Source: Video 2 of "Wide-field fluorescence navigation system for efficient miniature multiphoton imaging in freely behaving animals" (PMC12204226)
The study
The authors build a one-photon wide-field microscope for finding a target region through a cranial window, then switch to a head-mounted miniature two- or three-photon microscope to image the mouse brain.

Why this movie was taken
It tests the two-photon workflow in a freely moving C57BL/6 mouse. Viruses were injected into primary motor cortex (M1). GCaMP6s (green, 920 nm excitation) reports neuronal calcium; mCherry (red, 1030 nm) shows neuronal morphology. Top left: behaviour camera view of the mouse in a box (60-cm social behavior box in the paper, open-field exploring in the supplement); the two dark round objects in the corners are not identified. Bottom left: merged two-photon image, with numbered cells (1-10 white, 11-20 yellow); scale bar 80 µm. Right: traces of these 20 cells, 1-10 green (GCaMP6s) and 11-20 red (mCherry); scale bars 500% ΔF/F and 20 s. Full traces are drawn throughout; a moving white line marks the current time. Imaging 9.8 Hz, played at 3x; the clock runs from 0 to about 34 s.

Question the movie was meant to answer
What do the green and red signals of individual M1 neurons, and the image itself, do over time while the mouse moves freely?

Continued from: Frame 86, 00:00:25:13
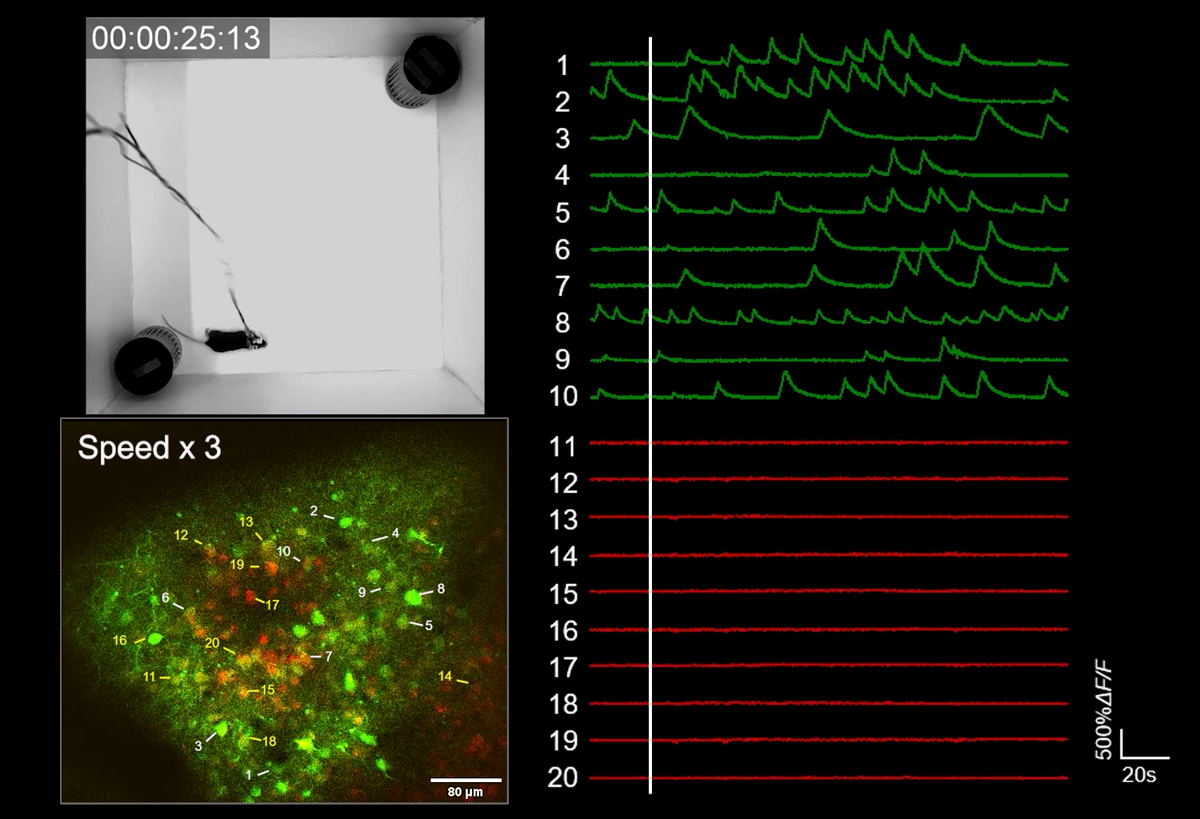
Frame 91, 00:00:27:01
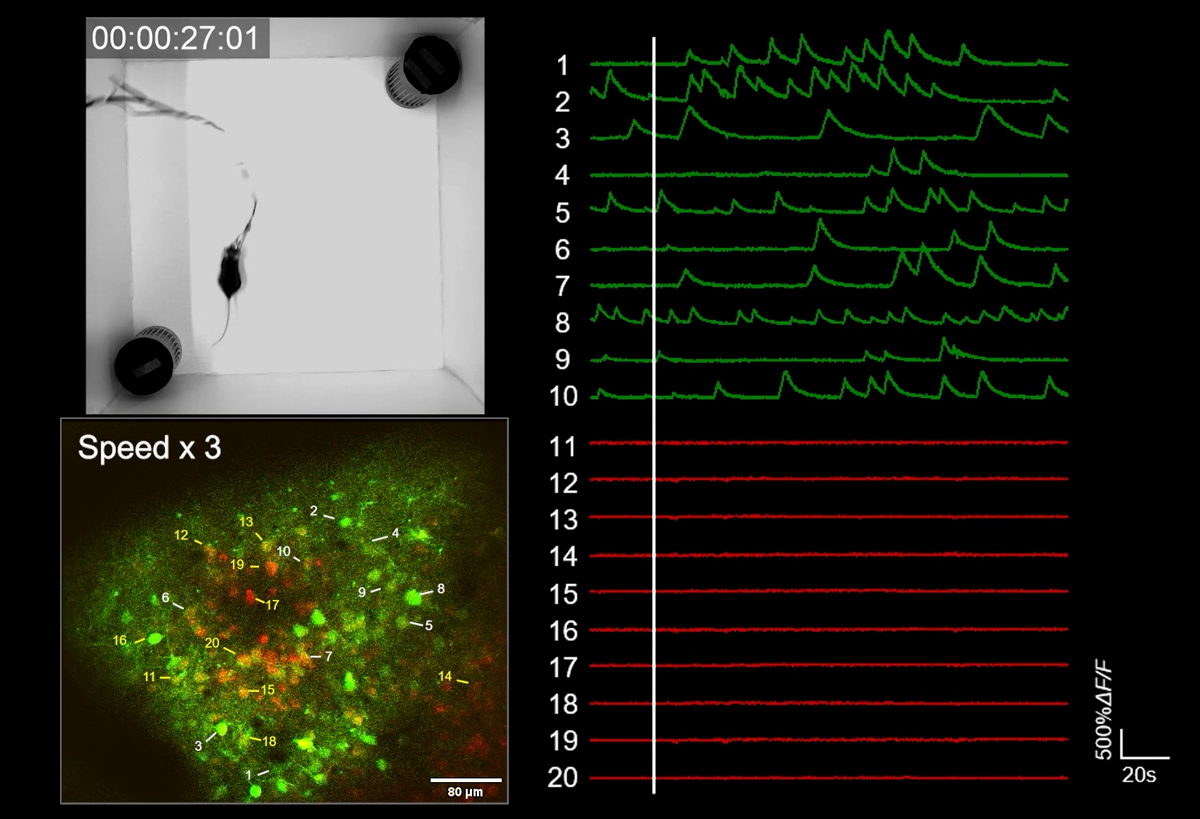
M1 activity hands over again as the mouse turns off the wall and sets out across the open floor. It makes only small adjustments along the wall at first, then pivots sharply head first and walks steadily inward, its tail trailing toward the object.

The fine branches between cells 12 and 16 lose most of their signal by the time the mouse is walking, while the soma at cell 16's marker stays bright. Their burst has probably ended. Branches in this patch also faded as the mouse left the wall earlier, but they were different branches, so the match does not link one neuron to that behaviour.

A round soma below cell 1 becomes bright instead, and another beside it starts to rise as the walk begins; cell 1's trace is flat, so both are probably unnumbered neighbours. A soma between cells 16 and 11 brightens steadily through the pivot. Beyond cell 4, the process that filled in earlier fades while the soma first active there lights up again by the end, a further sign of two neighbouring cells. Cell 5 is still dim.

mCherry somata hold position through the pivot, so sideways motion cannot explain the faded branches, though a slight focus shift could contribute.

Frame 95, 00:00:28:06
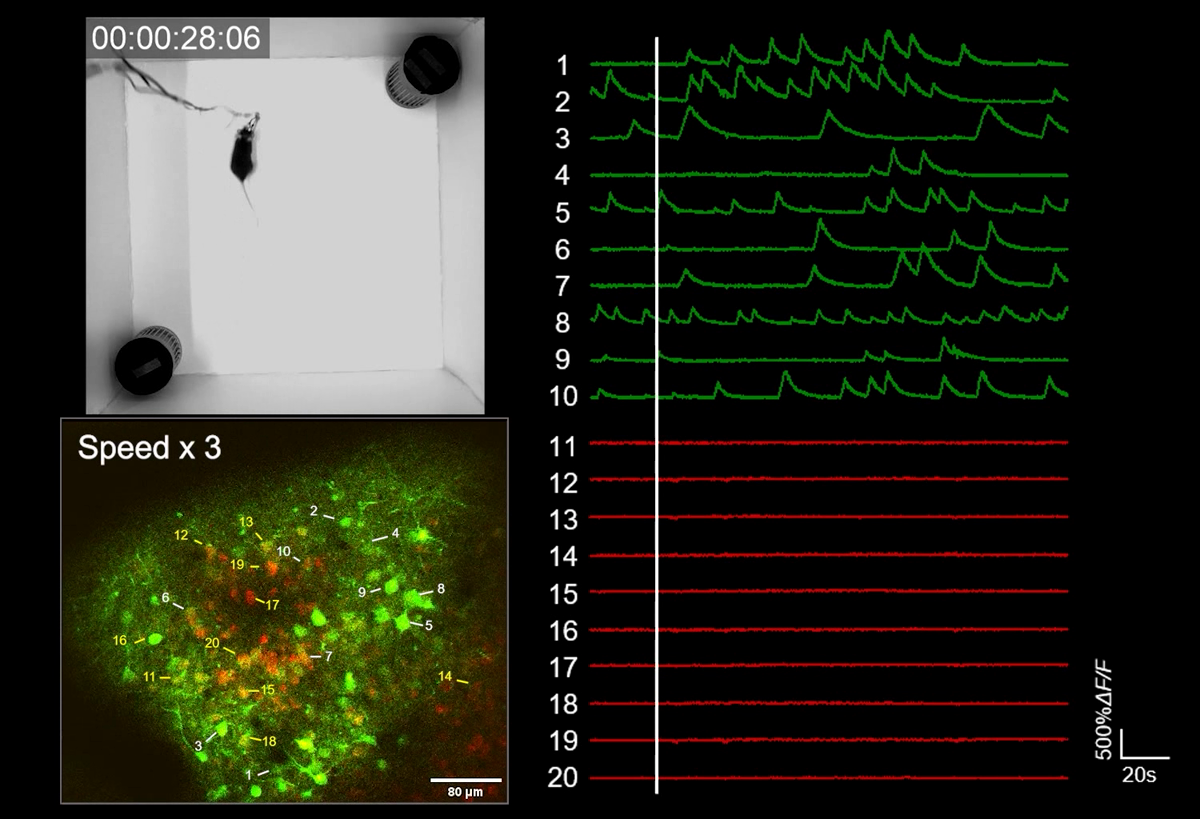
Cells 5 and 9 begin calcium transients almost together as the mouse walks steadily over open floor, parallel to the wall. Both stay dim for the first steps, then brighten sharply once the body has straightened, and cell 5 gains short processes. An unnumbered soma touching cell 8 rises in the same fraction of a second. The traces of cells 5 and 9 climb at this moment, while cell 8, in the middle of the three, does not jump. Signal spreading from shared neurites is therefore a less likely explanation, and the joint onset probably reflects shared input to M1, or chance.

Dendritic calcium also becomes more widespread. The soma beyond cell 4 lights its own branches again, and long branches above cells 2 and 4 fill in progressively; cell 2's trace is low, so these branches probably belong to other neurons. Fine processes around cells 3 and 1 appear with bright somata beside them. Between cells 12 and 16 a new tangle of branches starts to fill, so activity in that patch is not tied to leaving the wall.

The round soma below cell 1 and the left-hand one of the pair above cell 7 dim instead, while mCherry somata stay in place. A uniform focus shift is therefore unlikely, though it could still reveal some thin branches. Locomotion or arousal could drive this broader activity.

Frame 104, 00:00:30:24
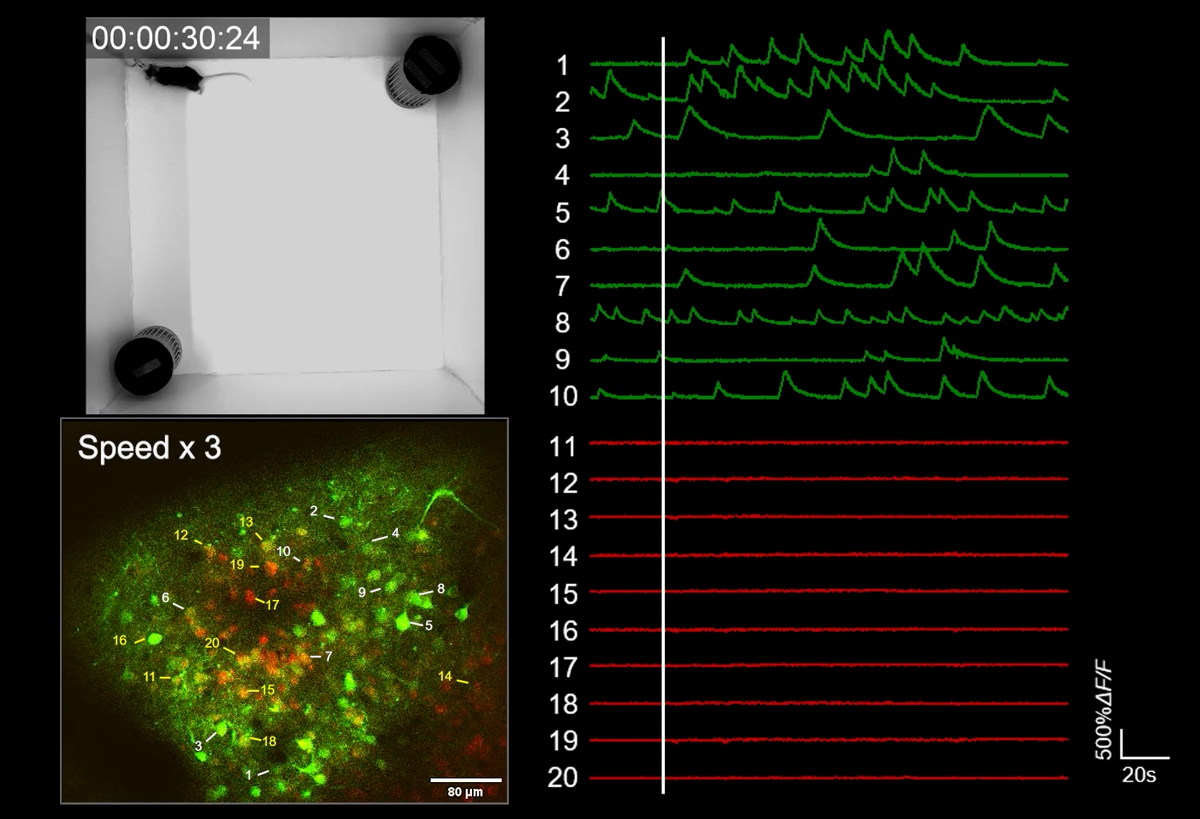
A dendrite-like process beyond cell 4 and the unnumbered neuron beyond cells 5 and 8 fill with calcium as the mouse reaches the wall and turns along it. The animal stops its advance with its head at the wall, then pivots and moves quickly to the corner. The curved process is strongly bright as the pivot begins and stays so, its thick trunk and tapering branches clearer than in earlier bouts. The soma near its base dims meanwhile, which supports a parent cell outside the focal plane; back-propagating spikes or local dendritic input could both produce this signal.

Elsewhere the widespread dendritic activity subsides: branches above cells 2 and 4 thin out, and somata below cell 1 dim. Cell 9 fades after its small transient, while cell 5 stays bright just past its peak, as slow GCaMP6s decay predicts.

mCherry somata hold position through the pivot, so sideways motion is unlikely, though a slight focus shift could help reveal the process. The neuron beyond cells 5 and 8 has now been active near slowing, crossing and turning, so no single movement explains it.

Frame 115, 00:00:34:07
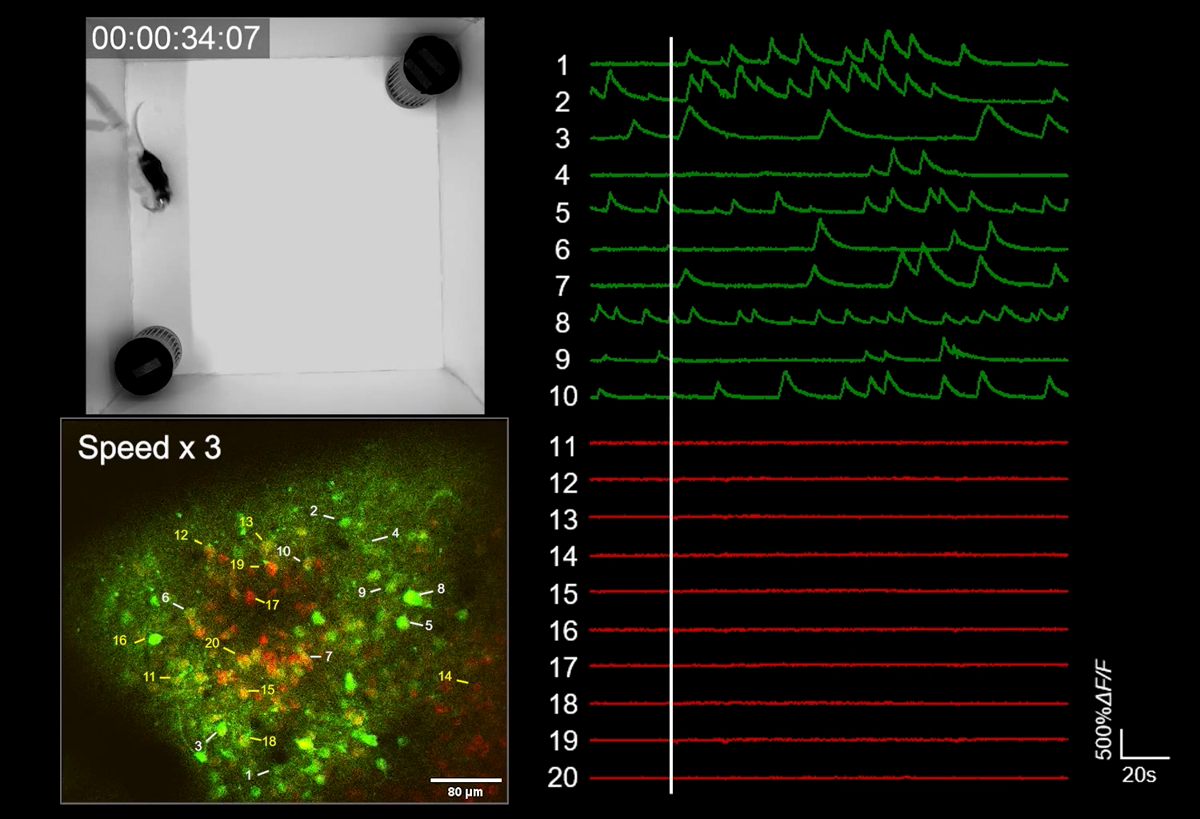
M1 activity changes hands once more as the mouse leaves the corner. The animal keeps its head in the corner for over a second, then pivots quickly onto the adjoining wall and walks along it, back toward the object it explored earlier.

Cell 6 fires its only clear event so far: its soma brightens near 32 s, just before the pivot, and its trace shows a small bump at the same time. Cell 8 starts another small transient as the pivot begins and is bright by the end, as its trace jumps. An unnumbered elongated soma beyond cell 18 lights up during the walk.

The curved process beyond cell 4 loses most of its signal through the pause and pivot, but a faint arc remains during the walk, so its calcium is only partly cleared. The neuron beyond cells 5 and 8 dims too, and cell 5 loses its short processes while its soma stays bright, as its trace falls.

mCherry somata hold position through the pivot, and their traces stay flat. Over these 34 seconds, then, neighbouring neurons produced separate, staggered transients in a laterally stable image. Slight focus shifts remain possible for thin branches, and single turns or steps do not reveal what any neuron encodes.

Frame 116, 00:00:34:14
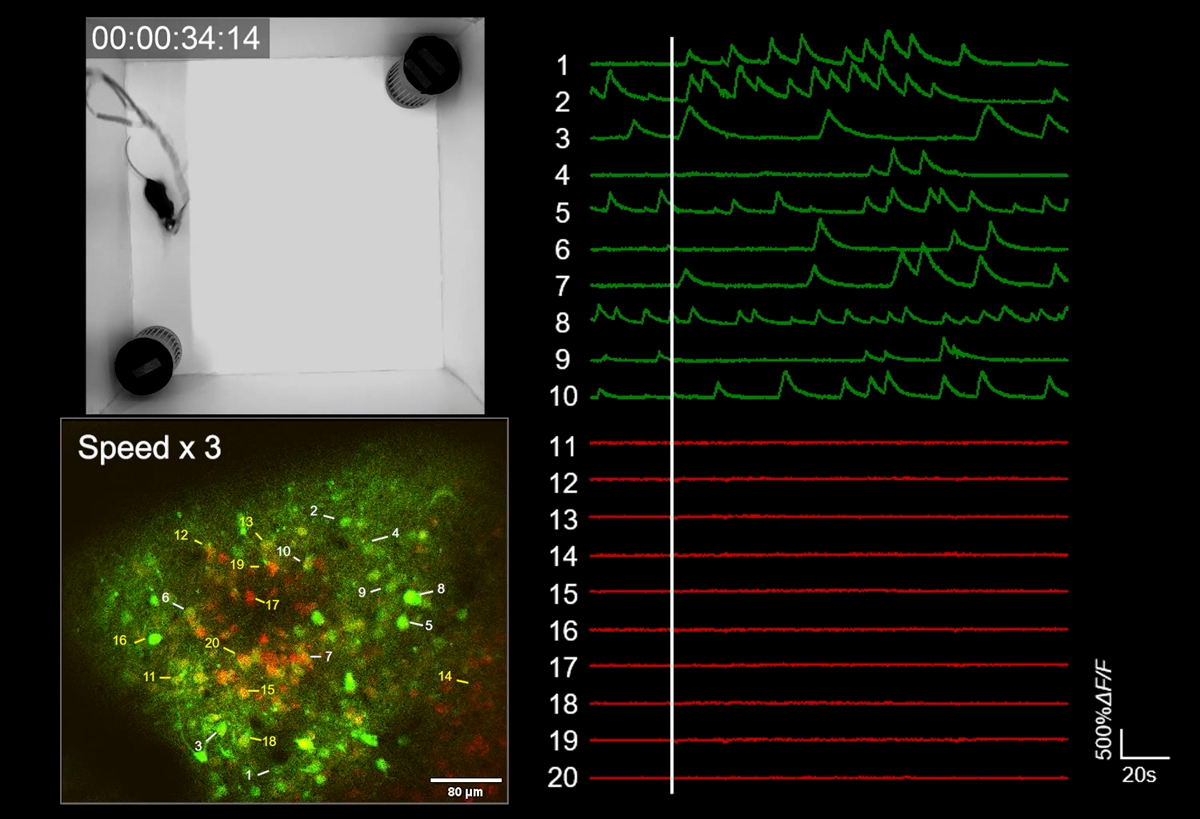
Cell 10 begins a small calcium transient in this last fraction of a second, while most of M1 barely changes. The mouse takes another short step along the wall, its head angled slightly toward the open floor and its tether swinging across behind it. The soma at cell 10's marker brightens further, at the start of a small bump in its drawn trace, and the soma just above cell 3 rises too. Cells 5 and 8 stay bright together, cell 5 because GCaMP6s still holds calcium from its falling transient, cell 8 from the transient it has just started. A few imaging frames are too short for most somata to load or clear enough calcium to show.

The faint arc of the curved process beyond cell 4 persists through this interval.

mCherry somata keep their places during the step and the cable swing, again indicating little sideways brain motion. The drawn traces of cells 1, 2, 3 and 7 rise within seconds of the current time, so a more coordinated episode probably follows, but the movie ends before those neurons can be seen brightening.

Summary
Neurons of primary motor cortex fire in bursts. Calcium enters through voltage-gated channels, binds GCaMP6s and takes about 2-3 s to fall by half in isolated cells here, so brightness outlasts firing. As the mouse walked, turned and investigated an object, activity passed between small, changing subsets of cells. Cell 2 rose from about 5.5 s and peaked at 8 s, with the soma beside it following. Cell 5 joined at about 6.5 s and again, with cell 9 and a third neighbour, near 28 s. Cell 3 rose from about 15 s and peaked near 18 s. Cell 8 fired small, repeated transients, peaking near 3, 11, 23 and 33 s. Cell 6 fired one small event near 32 s. Different sets of branches lit up between cells 12 and 16 in successive bouts, so several neurons probably contribute there. Dendritic signal was more widespread around 28 s, then subsided. Some thin branches dimmed well before somata, for example a long one above cell 2 near 8 s, though the process toward cell 4 faded in step with cell 2. The brightest somata exceed the display range, which hides their early decline.

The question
The movie answers this largely for the cells that fired. GCaMP6s in individual neurons rises and falls at separate times, and the image agrees with the drawn traces for cells 2, 3, 5, 6, 8, 9 and 10. mCherry somata hold their places to within about 0.5 µm and their brightness to within a few percent, even through sharp pivots, so the image as shown is laterally stable during free movement. Software alignment before display cannot be excluded. Slight focus shifts remain possible for thin branches. Only about 34 s of the roughly 200 s of traces are shown, so activity in cells 1, 4 and 7 is known only from the drawn traces. No neuron can be assigned to a movement.

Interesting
1. The curved process beyond cell 4 brightened near 6, 15.5 and 30.5 s, while the soma near its base stayed flat or fell. When that soma fired, near 12, 19 and 27 s, the process did not brighten. It is probably a dendrite of an out-of-plane neuron, carrying back-propagating spikes or local dendritic events. In layer 5 neurons of visual cortex, nearly all tuft events also appear in the soma (PMC6974354), which favours a separate parent over an uncoupled dendrite. Confidence is fairly high. Volumetric imaging with sparse labelling would test this.

2. Cells 5 and 9 and an unnumbered soma beside cell 8 rose within the same fraction of a second near 28 s, while cell 8 among them did not. That makes shared neurite signal less likely and shared input possible. Near 6-7 s the order was looser, with cell 9 rising almost a second before cell 5. Confidence is low. Neuropil-corrected correlations against shuffled traces, over longer recordings, would test this.

3. The GCaMP6s soma at cell 16's marker looked equally bright throughout while branches around it came and went. It sits at the display ceiling, so its constancy may only be clipping. It may also fire tonically, or GCaMP6s may be overexpressed and fill the nucleus, which happens after viral delivery and reduces responsiveness (PMC9699699 for GCaMP6m). Its drawn trace is mCherry, so I cannot choose. Its raw GCaMP6s trace, nuclear filling and patch recording could decide.

